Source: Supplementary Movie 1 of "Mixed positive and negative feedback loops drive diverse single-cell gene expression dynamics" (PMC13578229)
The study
The authors combine stochastic modelling with single-cell time-lapse microscopy to study gene circuits with mixed positive and negative feedback, using sigma factors of Bacillus subtilis. σV responds to lysozyme stress; it activates its own operon, which encodes both σV (sigV) and its inhibitor, the anti-sigma factor RsiV (rsiV).

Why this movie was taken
To compare two strains in which the feedback strengths differ. Cells grow in a mother machine microfluidic device at 37 °C. Top row, "WT": reporter strain JLB130 with the native σV circuit. Bottom row, "10x rsiV +sigV": strain JLB327, with ten extra copies of PsigV-rsiV and one extra PsigV-sigV. Each row shows five columns of cells. Red is constitutive mCherry, used for segmentation; green is YFP from the sigV promoter, reporting σV activity. Intensities were adjusted for display. Lysozyme (1 µg/ml) is added at 0 h. One frame every 10 min; the printed clock runs from -2.00 h to 8.00 h. Scale bar 1 µm.

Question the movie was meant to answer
How does σV reporter signal behave over time in individual cells of each strain before and after lysozyme is added, and how do the two strains compare in timing, level and cell-to-cell variation?

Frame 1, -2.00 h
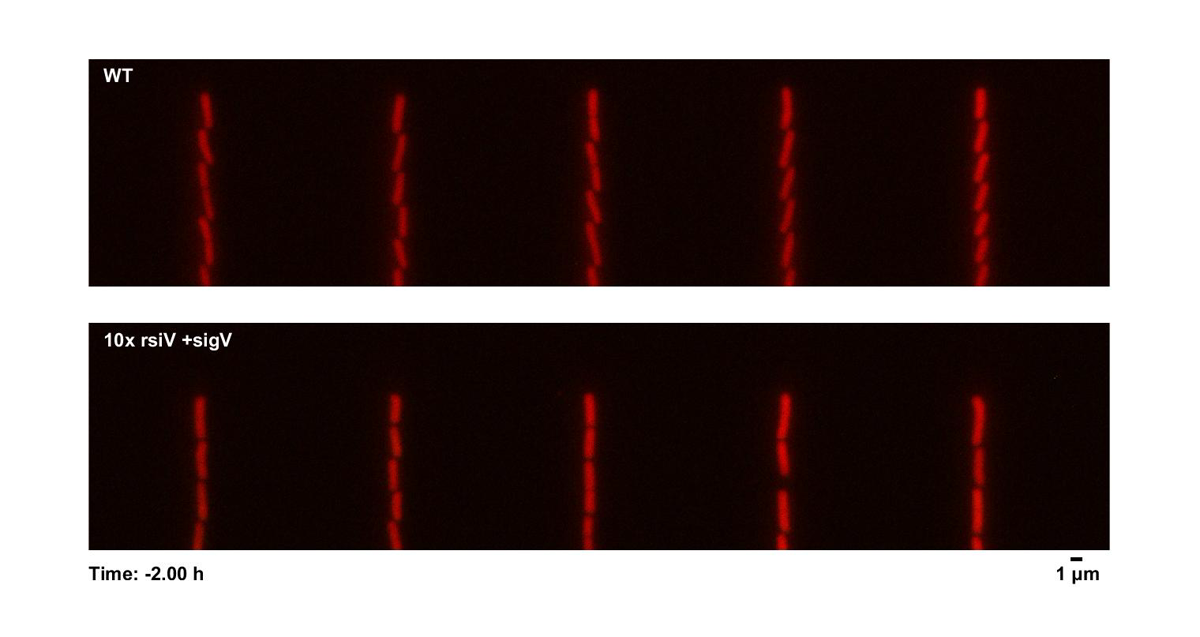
These Bacillus subtilis cells are growing without lysozyme, and their σV circuit is off or close to it. Each column is probably a lineage, with a mother cell held at the closed end of its channel and her descendants pushed toward the open end. From other work, the anti-sigma factor RsiV sits in the membrane and holds σV inactive. Lysozyme binds RsiV directly and exposes it to signal peptidase and then to the protease RasP, which frees σV to direct RNA polymerase to its target genes, including those that modify the cell wall to resist lysozyme (PMC4183432). Because σV drives its own operon, each activation makes more σV (positive feedback) and more RsiV (negative feedback). Ten extra PsigV-rsiV copies and one extra PsigV-sigV strengthen both arms, inhibition more in copy number, and the experiment asks how this alters when, how strongly and how uniformly cells respond.

At two hours before stress, the rods in both strains show constitutive mCherry. Wild-type cells have no PsigV-YFP above background, but the 10x rsiV +sigV cells carry a very faint signal, far below a real response. Their added copies probably leave the circuit slightly leaky rather than fully silent. Intact rods end to end, separated by division gaps, fit healthy proliferation, but one frame cannot show growth rate.

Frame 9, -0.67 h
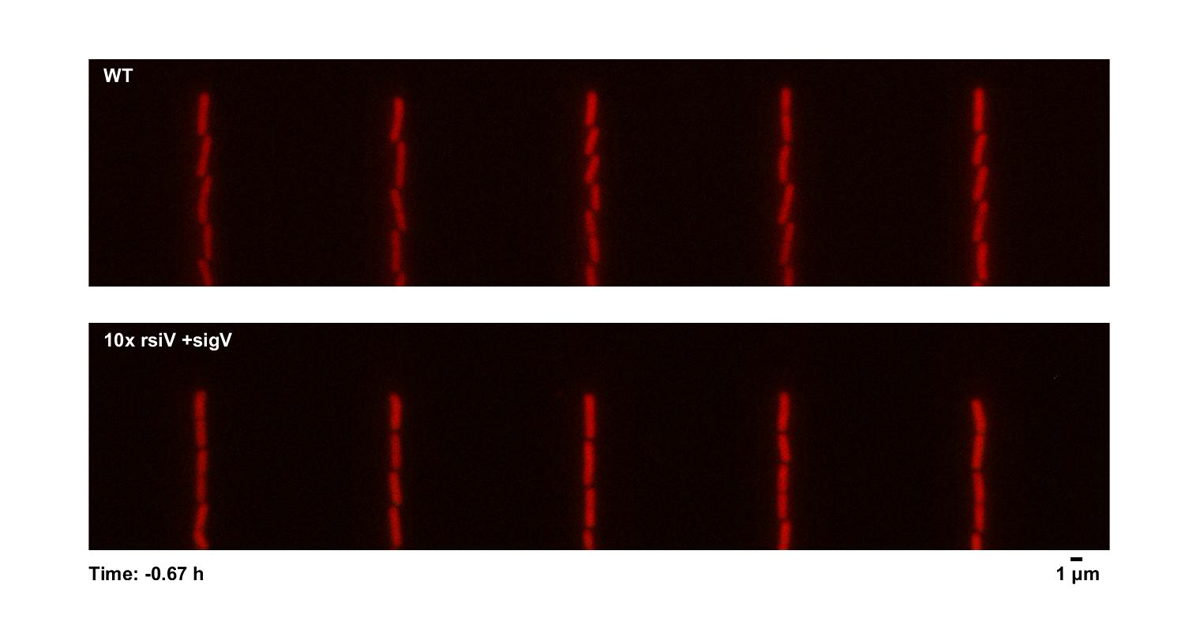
Both strains keep growing without switching σV on. In each column the rods lengthen and the division gaps reposition over these 80 minutes, yet the column stays about the same length. New cell mass must therefore be leaving through the open end while one cell stays at the closed end, which supports the earlier guess that these are proliferating mother-cell lineages. The constitutive mCherry stays steady and rods remain intact, so neither strain looks unhealthy before stress.

Wild-type cells stay at background. The modified cells hold their very faint PsigV-YFP throughout, uneven from cell to cell, and none rises into a response. Intact RsiV probably restrains most σV while growth dilutes both proteins, so the loop idles without igniting. The added copies are themselves driven by PsigV, so this leak probably also builds up some σV-RsiV complex before stress. In other work a second sigV copy alone raised σV activity without lysozyme, and unstressed cells with more PsigV-YFP tended to respond sooner (PMC8287880). Five lineages per strain cannot rule out rare spontaneous activation.

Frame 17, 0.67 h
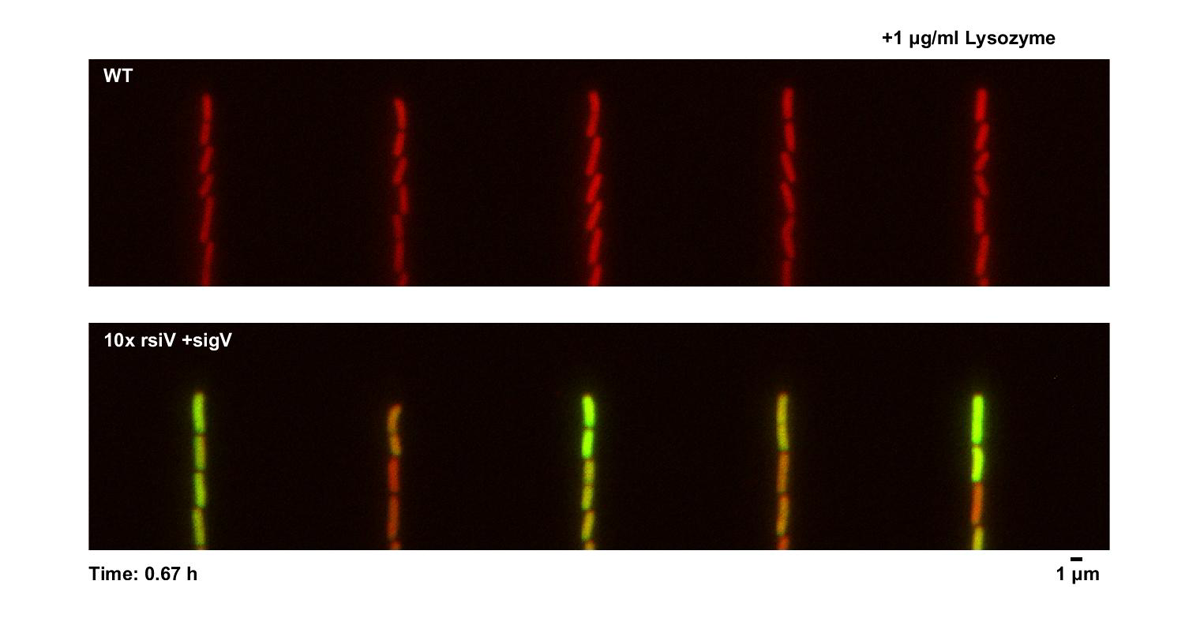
Lysozyme has switched on σV in the modified strain, while wild type is only at the edge of detection. In 10x rsiV +sigV cells, PsigV-YFP already rises above its faint baseline in all five columns at 0.17 h, is plain by 0.33 h and is strong in many cells by 0.67 h. Since YFP must be made and mature, which takes about 15 minutes in related strains (PMC8287880), σV must have been freed almost at once. Wild-type cells, still intact under the same stress, stay dark until 0.67 h, when a barely visible trace appears in a few cells of three columns.

The speed suggests that modified cells were primed: leaky expression probably stores σV-RsiV complexes, and cleaving them releases enough σV to ignite the positive loop. In other work, a second sigV copy, alone or with rsiV, made the response more uniform, whereas a second rsiV copy alone made it less uniform (PMC8287880). The extra sigV is therefore the likelier cause of the fast start, though this movie cannot separate the two additions.

Response strength varies: adjacent cells at one closed end, possibly sisters sharing inherited protein, are very bright while the next cell is weak. Small initial differences in σV or RsiV are probably being amplified by feedback.

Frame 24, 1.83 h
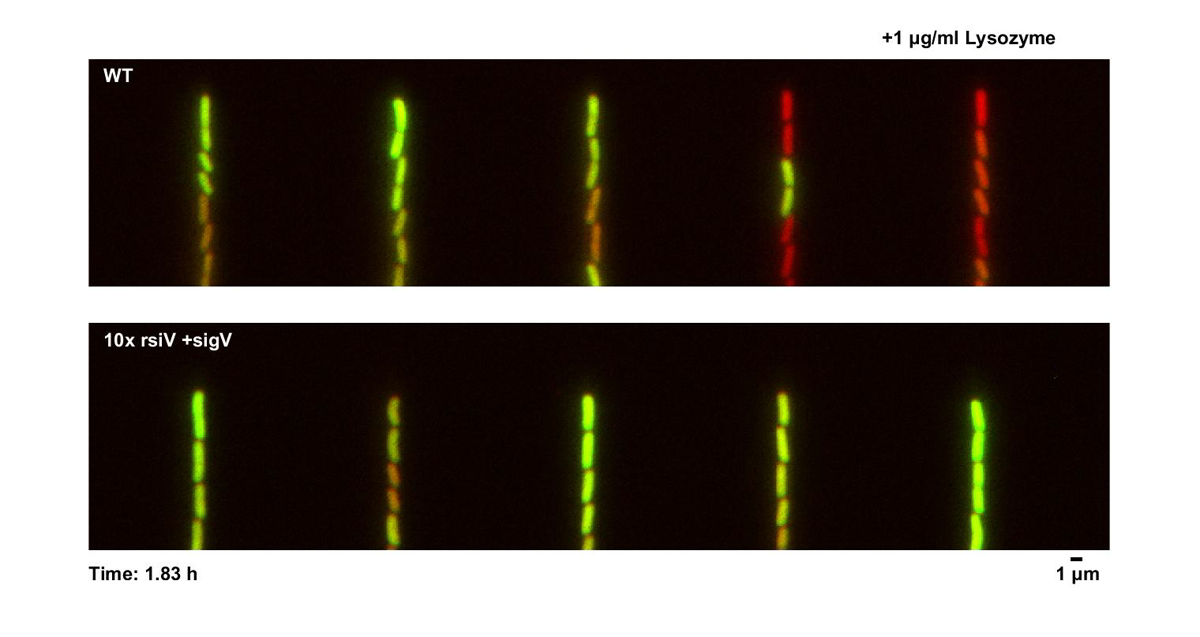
Wild-type cells are now switching on σV, but one by one, so timing differs far more between them than in the modified strain. YFP becomes visible at about 0.8 h in closed-end cells of the first three columns, but at the same time also in cells nearer the open end of the third and fifth, with dark cells between. Many brighten strongly by 1.83 h. In the fourth column a single interior cell begins to activate at about 1.0 h and then divides into two bright daughters, while cells on both sides stay dark. In the fifth, the early open-end cells are largely pushed out as a separate interior group rises faintly from 1.67 h. Neighbours share the same medium and activation starts at either end or in between, so lysozyme delivery alone does not explain the pattern. Each cell probably waits until chance release of scarce σV ignites the positive loop, and daughters inherit that state.

The modified cells stay on, and some lineages are near a plateau from about 1 h, perhaps because new RsiV balances freed σV. The second column stays weaker and uneven, so this strain starts more synchronously without reaching one uniform level.

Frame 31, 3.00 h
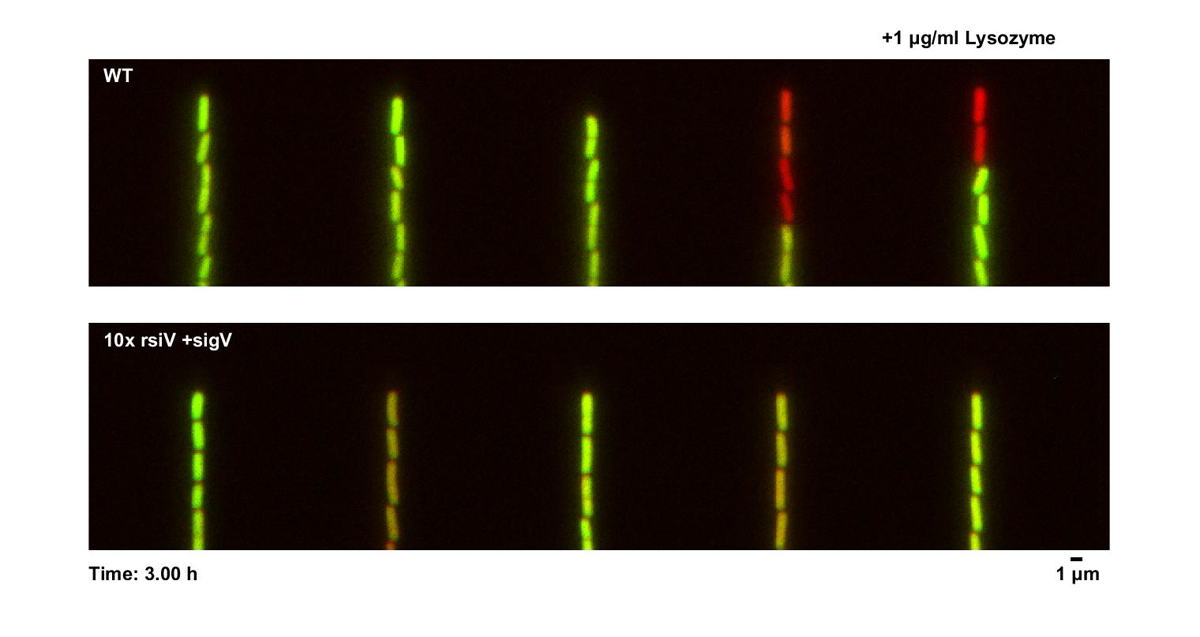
Wild-type activation is spreading by fresh, independent switching and by inheritance. In the first three columns the remaining weak cells have brightened until nearly every cell is strongly on. In the fifth, weak interior cells rise to high PsigV-YFP between about 2 and 2.7 h, while the closed-end cell stays dark and divides into two dark daughters. Position in the channel thus does not set the order, which further weakens a delivery explanation. In the fourth column growth carries the active family toward the open end without igniting its dark neighbours, so the on state passes by descent; the two closed-end cells show only a faint rise by 3 h.

The modified strain stays on in every column, but the fourth and fifth dim by about a quarter to a third, the third dims slightly and the second remains low. The earlier plateau is therefore better read, in some lineages, as a peak followed by partial decline. Accumulating RsiV probably restrains σV while growth dilutes existing YFP, though neither process is measured here.

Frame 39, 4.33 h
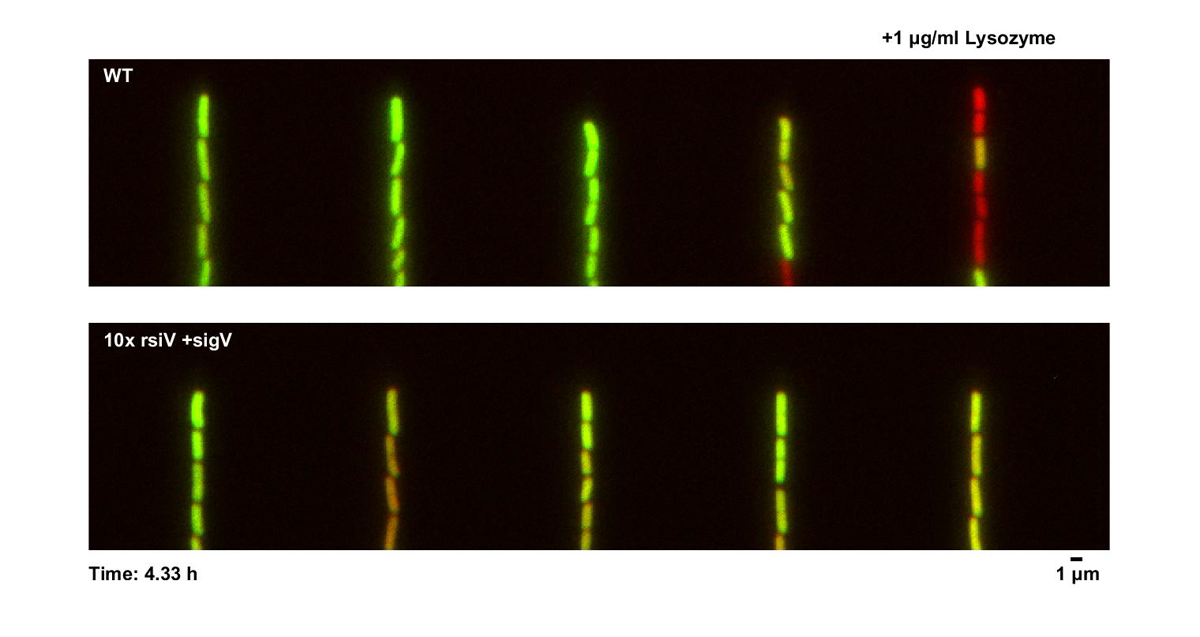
Late wild-type switching is still happening, hours after stress began. In the fourth column, the two faint closed-end cells climb together to high PsigV-YFP by about 3.7-3.8 h and divide into active daughters, as expected if they inherited a similar σV state and crossed the ignition threshold close together. The dark cells below them are pushed toward the open end without switching on. In the fifth, the closed-end lineage keeps dividing while dark, and its progeny push the active cells out of the open end. One of them then switches on alone, faintly at about 3.8 h and clearly by 4.0-4.2 h, with dark relatives on both sides. Non-activated cells therefore still proliferate at this lysozyme dose. Once on, wild-type cells in the first three columns stay high.

The modified strain stays on but fluctuates: closed-end cells of the fourth column rebrighten from about 3.5 h, while the third and fifth dim slightly. That recovery corrects my "peak followed by decline" for the fourth column. Strong RsiV feedback, with σV still driving its own operon, probably lets activity dip and recover without switching off.

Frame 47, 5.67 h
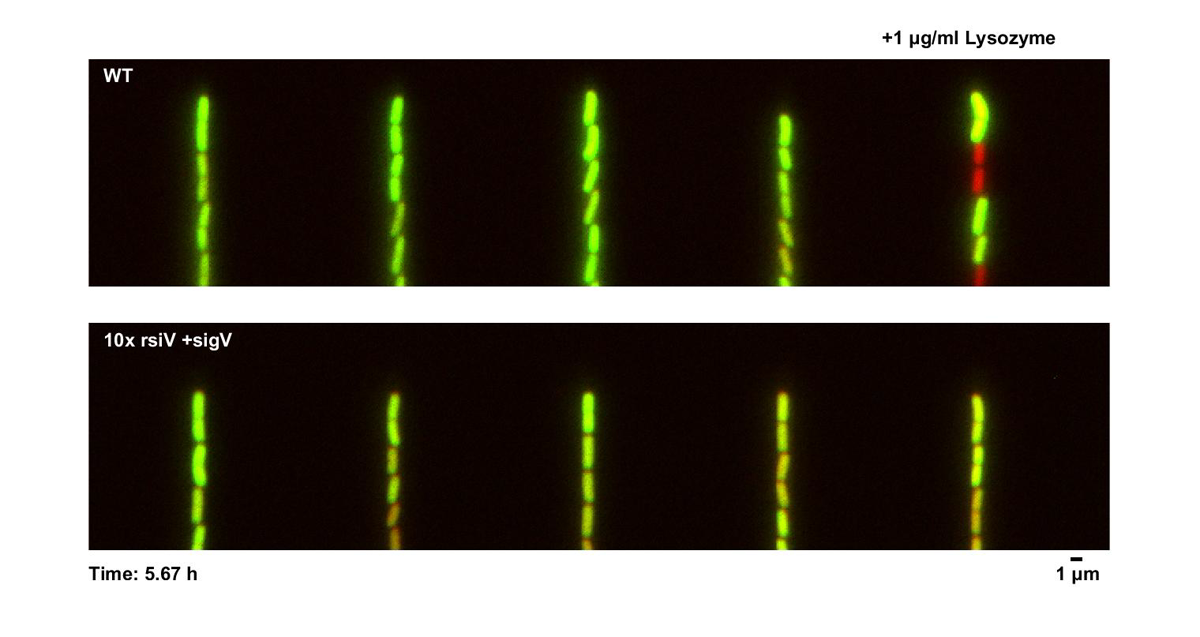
The last silent wild-type mother lineage has now ignited, nearly five hours into the stress. In the fifth column the closed-end cell shows faint PsigV-YFP at about 4.7 h, then more than doubles every 10 minutes until it passes the top of the display range at about 5.2 h. The adjacent cell, probably its sister, stays dark and divides into two dark cells. The interior cell that switched on alone near 4 h has meanwhile given two bright daughters. Likely sisters diverging in one channel supports a chance trigger in each cell: a long wait, then a rise of about half an hour, far faster than growth, as σV amplifies itself.

Modified cells all stay on while their levels wander out of phase: the fourth column dims, the third brightens, and the long-weak second rises from its closed end. Its low state was therefore not fixed. Wild-type cells in the fourth column also dip and partly recover, so fluctuation while on is not unique to the RsiV-rich strain, as I had implied.

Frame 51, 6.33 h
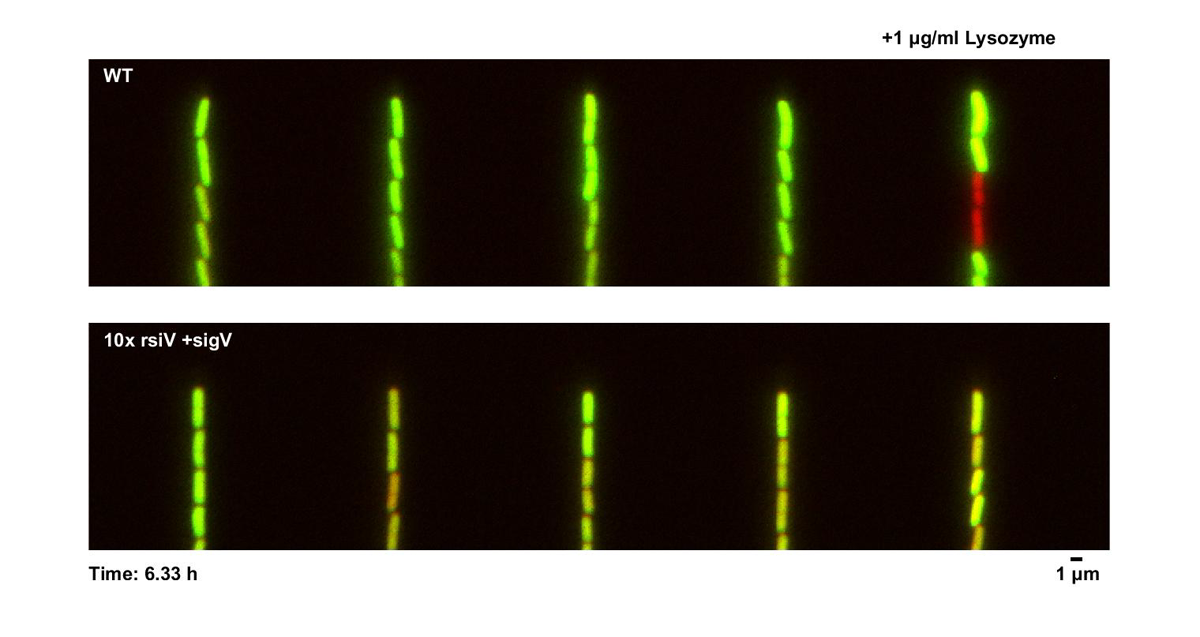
ΣV state is now passing through division in wild type with no new ignition. In the fifth column the recently ignited closed-end mother completes division into two strongly PsigV-YFP-positive daughters. The dark cells directly below lengthen by about half in 40 minutes and appear to begin dividing, still without visible YFP after more than six hours of lysozyme. On and off neighbours grow at broadly similar rates, so the dark cells are not simply arrested. They probably still lack enough free σV to ignite the positive loop, while the active daughters inherit enough σV to sustain it.

Among cells already on, wild-type levels still vary: the fourth column regains high YFP near its closed end as dimmer relatives move outward, while interior cells in the first column stay weaker. In the modified strain every cell remains on, but the second column's closed-end cells dim again, making their earlier rise transient, while the fourth's closed-end cell brightens modestly. This fits continuing fluctuation around an intermediate level, probably set by RsiV restraint and dilution.

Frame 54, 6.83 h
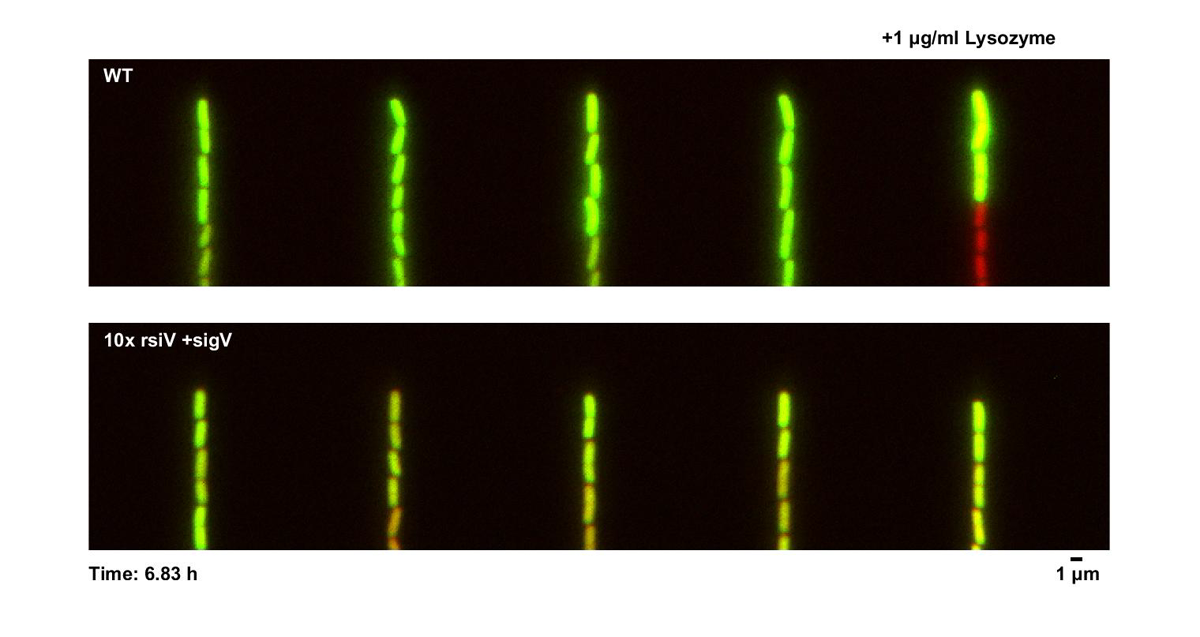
Wild-type cells keep their σV state through another round of division, and no new cell ignites. In the fifth column the dark cells complete the divisions suspected earlier, giving about four short cells by 6.67 h, all without visible PsigV-YFP. They lengthen at a rate similar to the active closed-end family, whose second cell also divides, so silence still carries no obvious growth cost at this dose. That family's growth pushes the dark cells toward the open end and the older active family out of view. The dimmer wild-type cells in the first and fourth columns likewise shift outward as bright relatives multiply, so much of this brightening is lineage replacement rather than new induction.

In the modified strain, levels still drift without switching off: the first column's interior dims slightly, the fifth's weak interior cells brighten, and the second stays low. Strong RsiV feedback probably holds σV within an intermediate range, but not at a fixed level.

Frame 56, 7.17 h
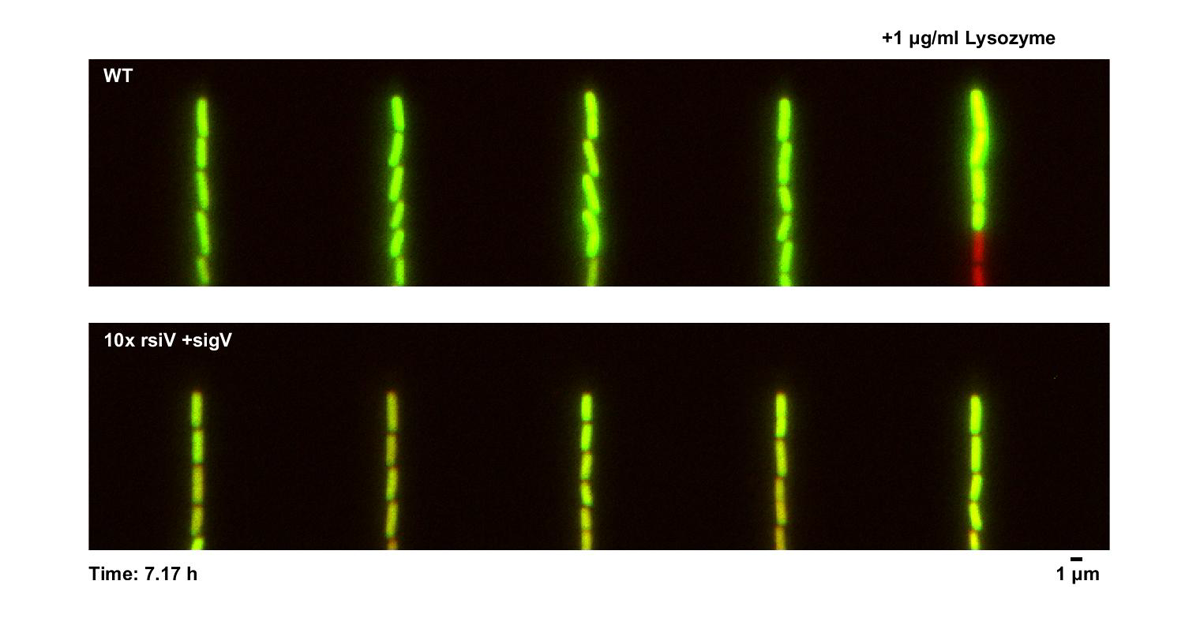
Wild-type σV states remain heritable rather than spreading to neighbours. In the fifth column, the active family lengthens by about a quarter in 20 minutes, implying a doubling time of roughly an hour, and pushes its dark relatives toward the open end. The remaining dark cells still lengthen with no visible PsigV-YFP after seven hours of lysozyme. The dark share in view therefore shrinks through displacement, not new ignition. Fourth-column cells divide again and the daughters stay bright, as expected if inherited free σV sustains the positive loop.

Modified cells all remain on, but their levels diverge. The first column's interior cells and the cell next to the fourth column's mother look dimmer, while the fifth column becomes more evenly bright. The third column's closed-end cells divide into similarly bright daughters, and the second column stays low. Inherited protein probably keeps close relatives alike for a time, while fluctuating σV release, RsiV restraint and dilution pull lineages apart.

